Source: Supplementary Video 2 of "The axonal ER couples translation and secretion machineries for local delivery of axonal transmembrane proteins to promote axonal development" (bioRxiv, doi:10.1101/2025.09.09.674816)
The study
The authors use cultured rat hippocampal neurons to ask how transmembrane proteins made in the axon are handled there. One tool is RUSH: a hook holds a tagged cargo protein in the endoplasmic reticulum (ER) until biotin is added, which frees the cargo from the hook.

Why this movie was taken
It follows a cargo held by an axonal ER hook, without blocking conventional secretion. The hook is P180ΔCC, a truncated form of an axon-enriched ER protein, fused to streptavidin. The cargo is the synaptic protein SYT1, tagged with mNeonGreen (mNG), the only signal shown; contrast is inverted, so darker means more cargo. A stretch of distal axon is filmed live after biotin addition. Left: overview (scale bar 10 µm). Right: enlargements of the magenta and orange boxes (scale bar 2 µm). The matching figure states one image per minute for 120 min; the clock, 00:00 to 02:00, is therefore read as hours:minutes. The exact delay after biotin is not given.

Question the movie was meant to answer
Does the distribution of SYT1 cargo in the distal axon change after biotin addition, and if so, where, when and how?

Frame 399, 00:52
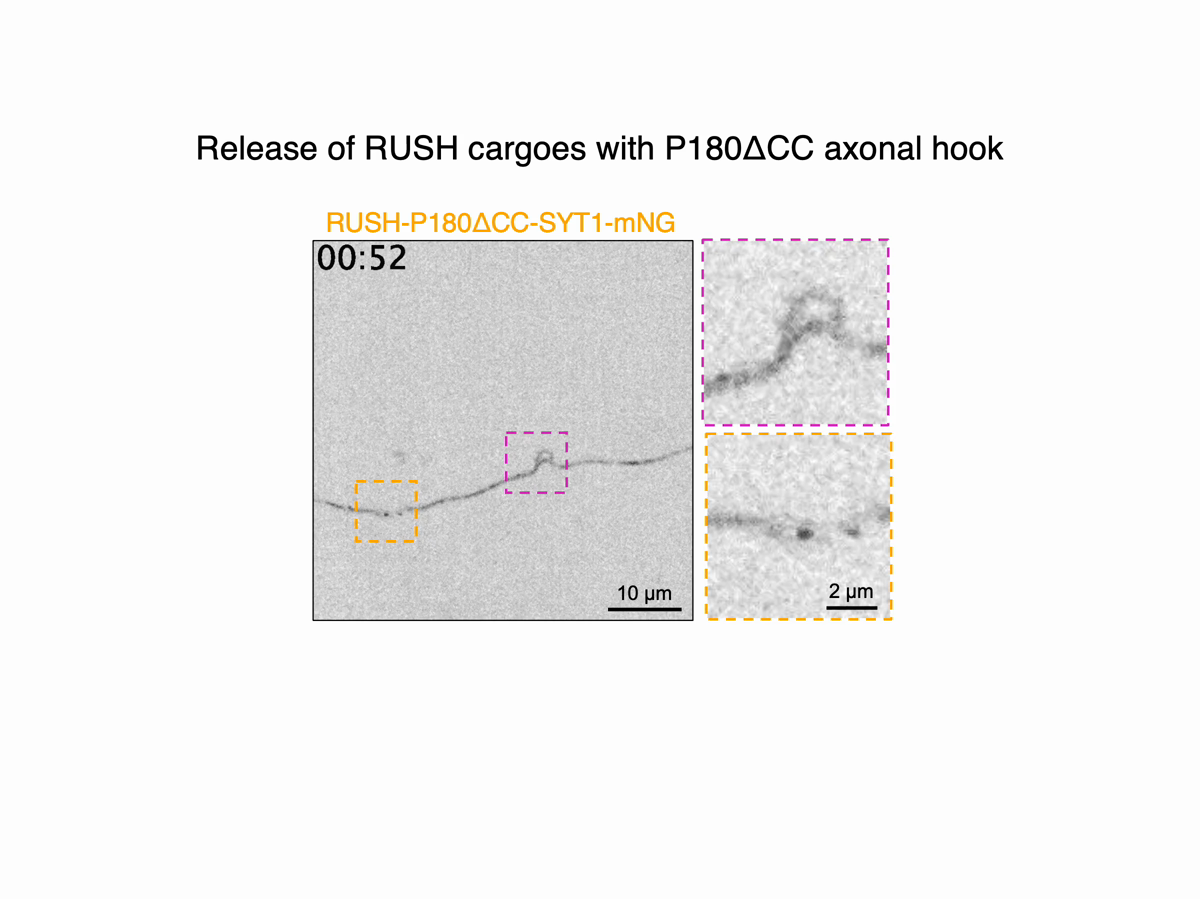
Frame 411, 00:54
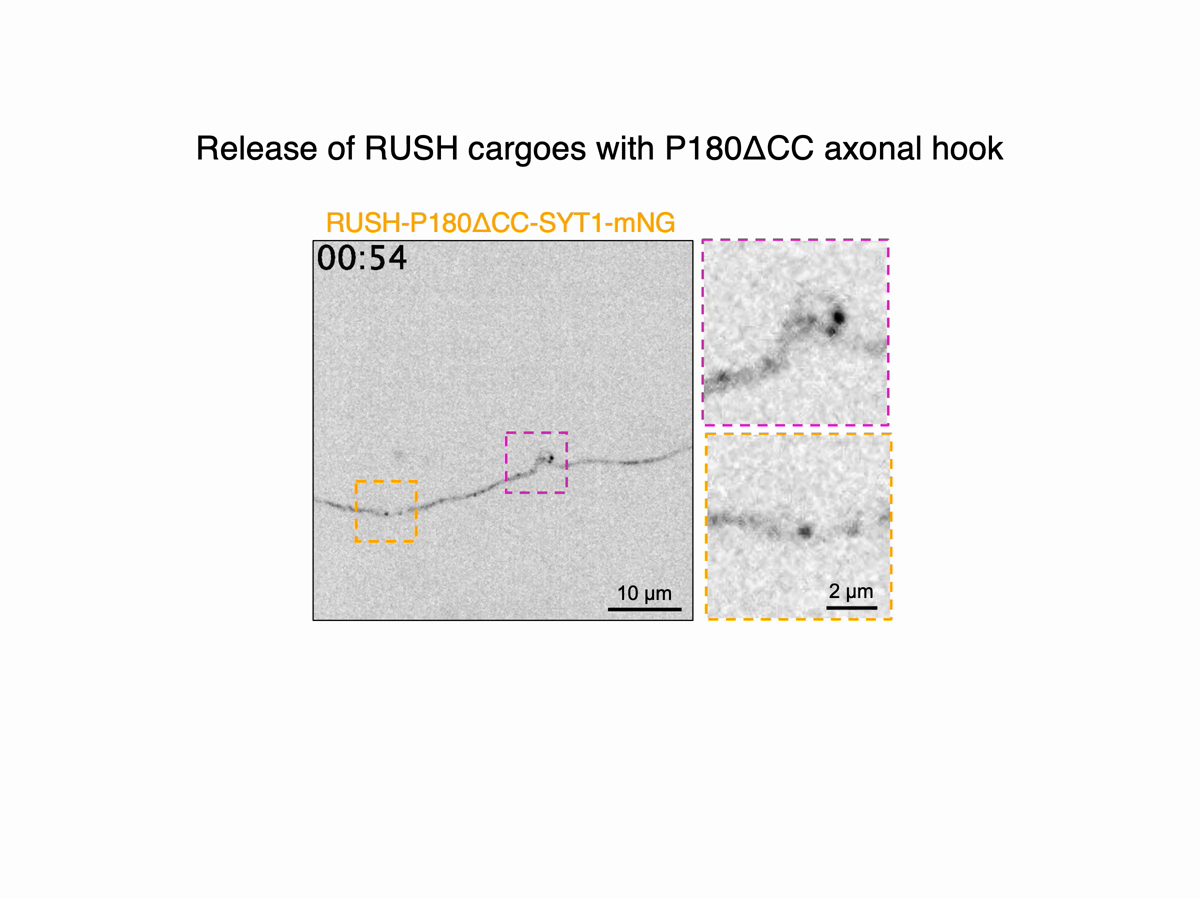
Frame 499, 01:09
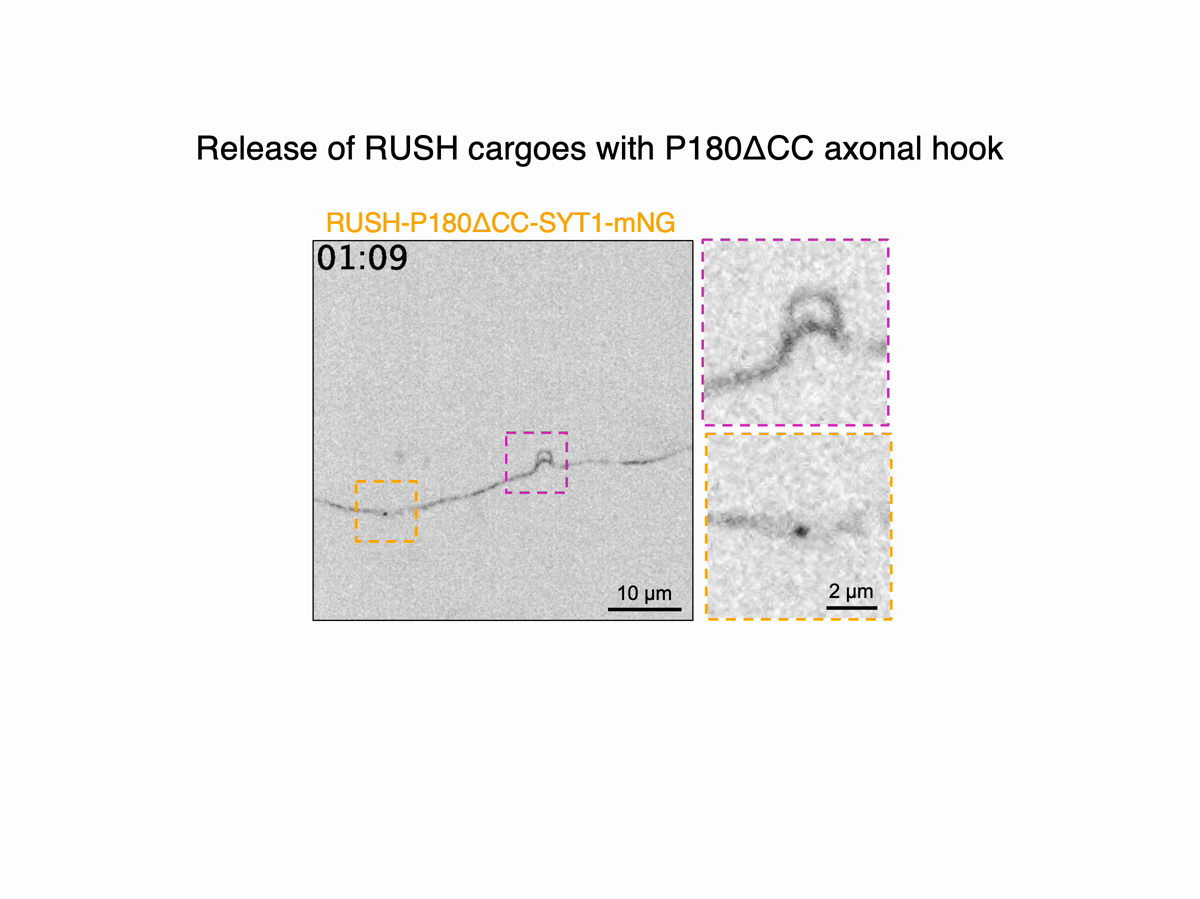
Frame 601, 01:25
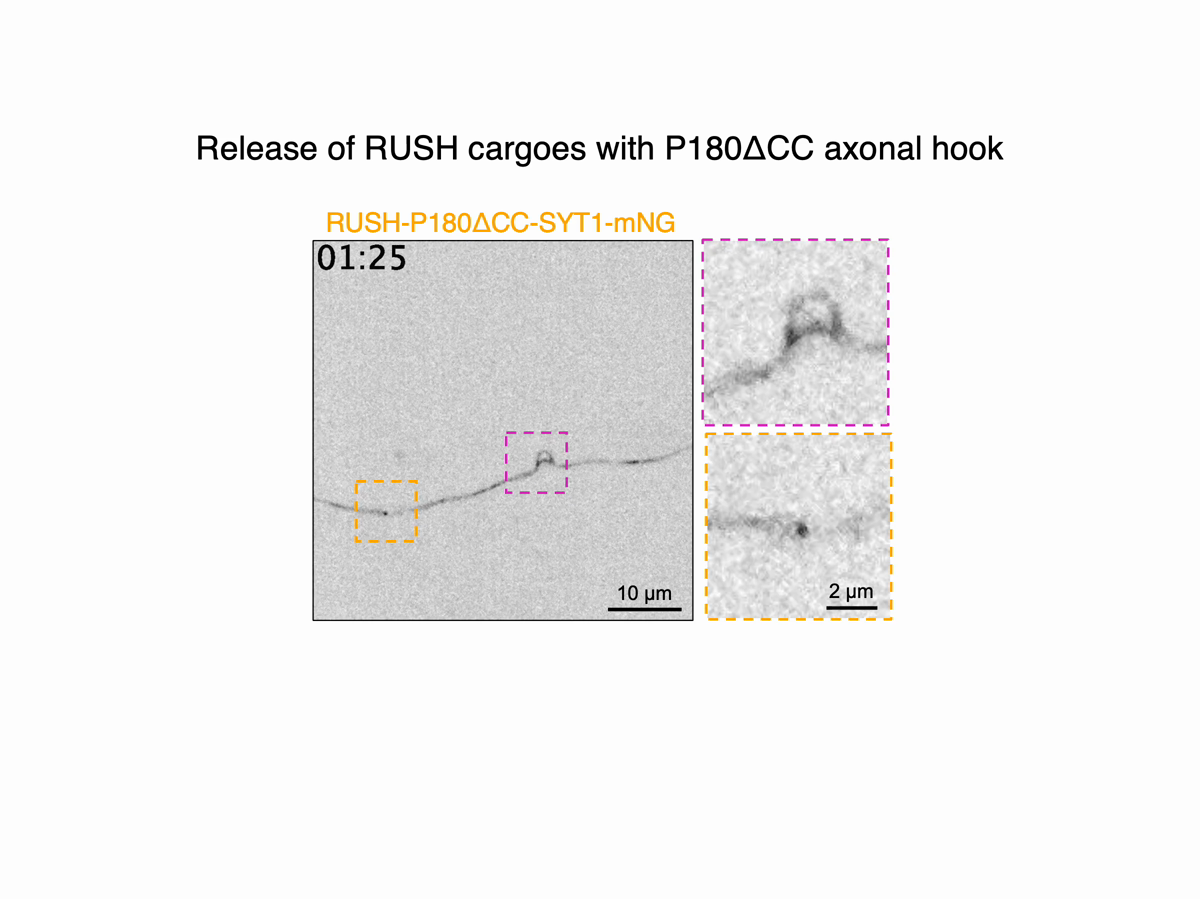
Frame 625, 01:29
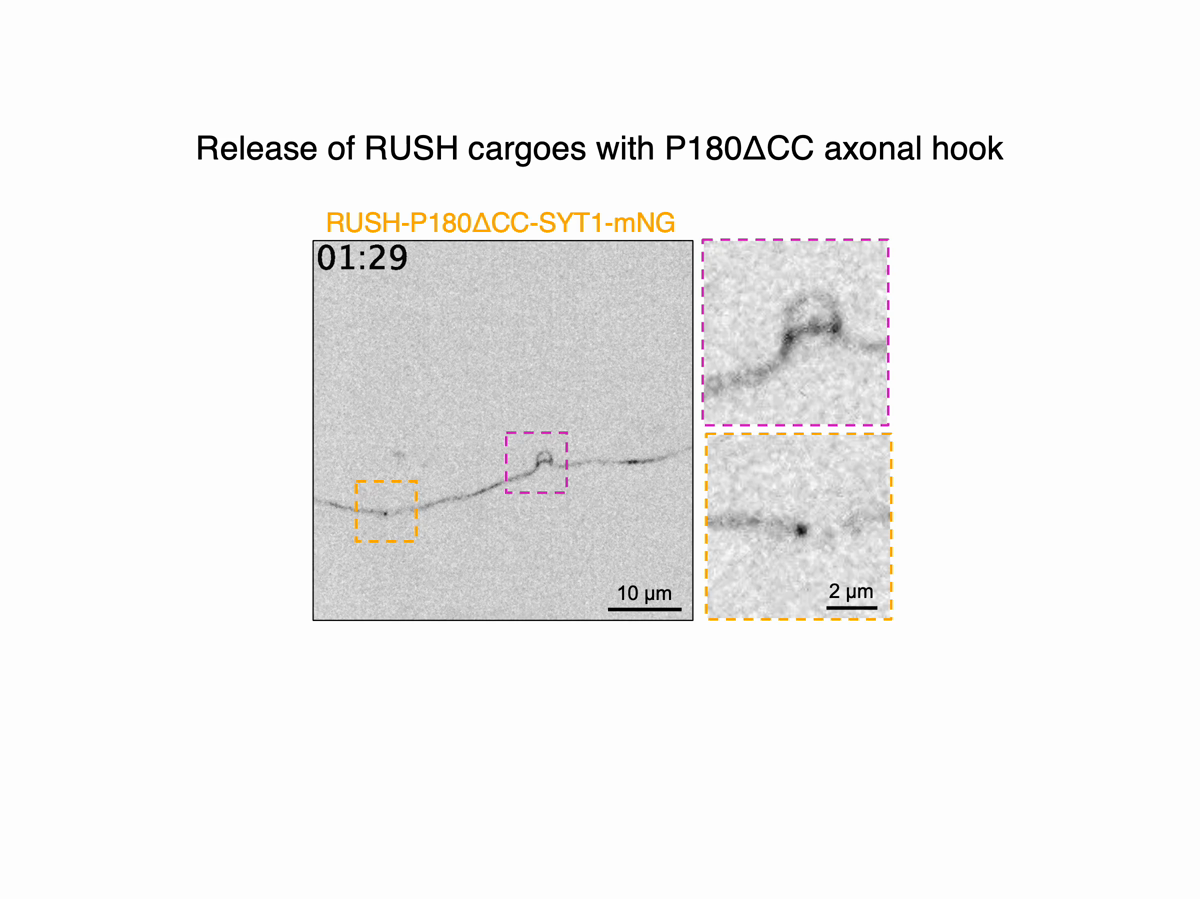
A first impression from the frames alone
A fixed SYT1 punctum forms in a formerly dim segment and outlasts the episode by about an hour. Seen: the line at the bend becomes faint and patchy near 00:43, a weak spot appears by 00:47 and is dense by 00:50. It stays in nearly the same place to 02:00 while the other spots dissolve. Inference: local depletion before condensation favours gathering of nearby cargo over arrival of a carrier. Persistence separates it from the reversible spots. It is the best candidate for local accumulation at an exit site, a post-ER organelle or a stably remodelled ER element.

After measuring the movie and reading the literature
A lasting cargo spot forms in an axon
In one filmed axon, 1 of 8 spots of SYT1 cargo that appear at about 47-60 minutes stays in place to the end while the other 7 fade, and the authors already show this very spot in their figure, labelled "Stable".

The tests that would name this spot, an ER, exit-site, endolysosomal or presynaptic marker, photobleaching, faster imaging and a no-biotin film, cannot be run here, and the one comparable movie does not repeat it: in the cut axon of Video 3 bright accumulations shift and jump (0 of 1). Everything below is one axon.

What is seen: SYT1 cargo starts as a continuous line. At about 47-60 min eight spots appear along it. One, at the shallow bend, is visible at min 47, dense by 50-52 and present to min 120. It keeps its full excess, while the other seven fall below half height by min 61-69, three of them ending slightly above baseline. It never drops below half its median amplitude in 71 of 71 frames and stays within about 0.36 by 0.33 um with slow drift. Drift, focus and clipping do not explain it. The observation is confirmed.

What counts against the first reader's inference: the bend was the weakest stretch from the start, and by min 43-47 the whole axon had faded (0.84 outside, 0.71-0.77 beside the spot). The sharp loss to the right, to 0.40, comes together with spot growth, not before it. That gap is not special either: it is only the fifth lowest of 53 windows along the axon, and some stretches with no lasting spot lose as much. Neighbour losses are similar in size to the spot's gain, but include axon-wide fade and are display grey values. Nor is lasting accumulation unique: from about min 80 at least four other places gain cargo and keep it, one by more than the bend spot (+75 against +63).

Best inference, about 50%: released SYT1 gathers at a stable site on or near the axonal ER. A carrier that arrived and parked, or delivery to an existing organelle, remains possible at one image per minute (about 30%). A local break or retraction of the tubule is weaker (about 12%); reversible ER fission is known in neuronal soma and dendrites (PMC2668765), but there is no ER marker here. Cause and compartment are untested.

The paper already contains the finding. Fig. 2f shows this box at 0, 55, 60, 67 and 80 min under the label "Stable", and the text says some vesicles "remained stably attached to the ER", citing this video. What is left as new is a few numbers. The spot is real, but it is the authors' own example, so its interest as a discovery is low.

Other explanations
(1) A carrier that arrived and parked, or delivery into a pre-existing lysosome or presynaptic site: not excluded at 1 frame/min; the slow growth is weakly against a single arrival. Late accumulation at four other places would fit delivery to presynaptic or storage sites. About 30%.
(2) Local ER tubule fission or retraction with cargo held in the end: for, bend straightens and the spot ends the left line at min 120, gap stays at 0.48 of start. Against, such a loss is found elsewhere without a spot, a faint line remains to the right, no ER marker. About 12%.
(3) Imaging stress causing axon-wide beading could underlie (2); no control movie, untested. About 5%.
(4) Focus, drift, clipping or compression: registration shift <=0.4 px, same spot in overview, enlargement and published figure. Under 3%.

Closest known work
Source preprint 10.1101/2025.09.09.674816 (opened): nearest, same spot and same reading. Left as new: only numbers (1 of 8, range of movement, neighbour signal).
PMC5624785 (opened, passages): GluA1 released from dendritic ER gathers in local puncta (length constant 11.6 um), identified as ERGIC; differs in compartment, cargo and release tool.
PMC7390636 (opened, passages): COPII sites stay on ER tubules in non-neuronal cells, even after the ER is fragmented; differs in cell type and 2 min movies.
PMC2668765 (opened, passages): reversible ER fission in neuronal soma and dendrites after glutamate or NMDA; precedent for rival 2.
PMC11338522 (opened, passages): P180 delta-CC construct in axons; no release experiment in the passages read.

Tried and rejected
Depletion before condensation: not supported as a strong claim. A special, lasting gap as evidence of a break: weakened by windows elsewhere with equal loss. "Only this site keeps cargo": true within the 8 episode spots, false for the axon, where four other places accumulate cargo late. Exact mass balance: display grey values and axon-wide fade. Repeat in Video 3: not found, while the same kymographs do show its large accumulations (columns left of about x 90 are clock text). Travelling wave: depends on threshold. Artefact causes: excluded. Six literature searches gave no other axonal film of such a spot; absence there is weak evidence.

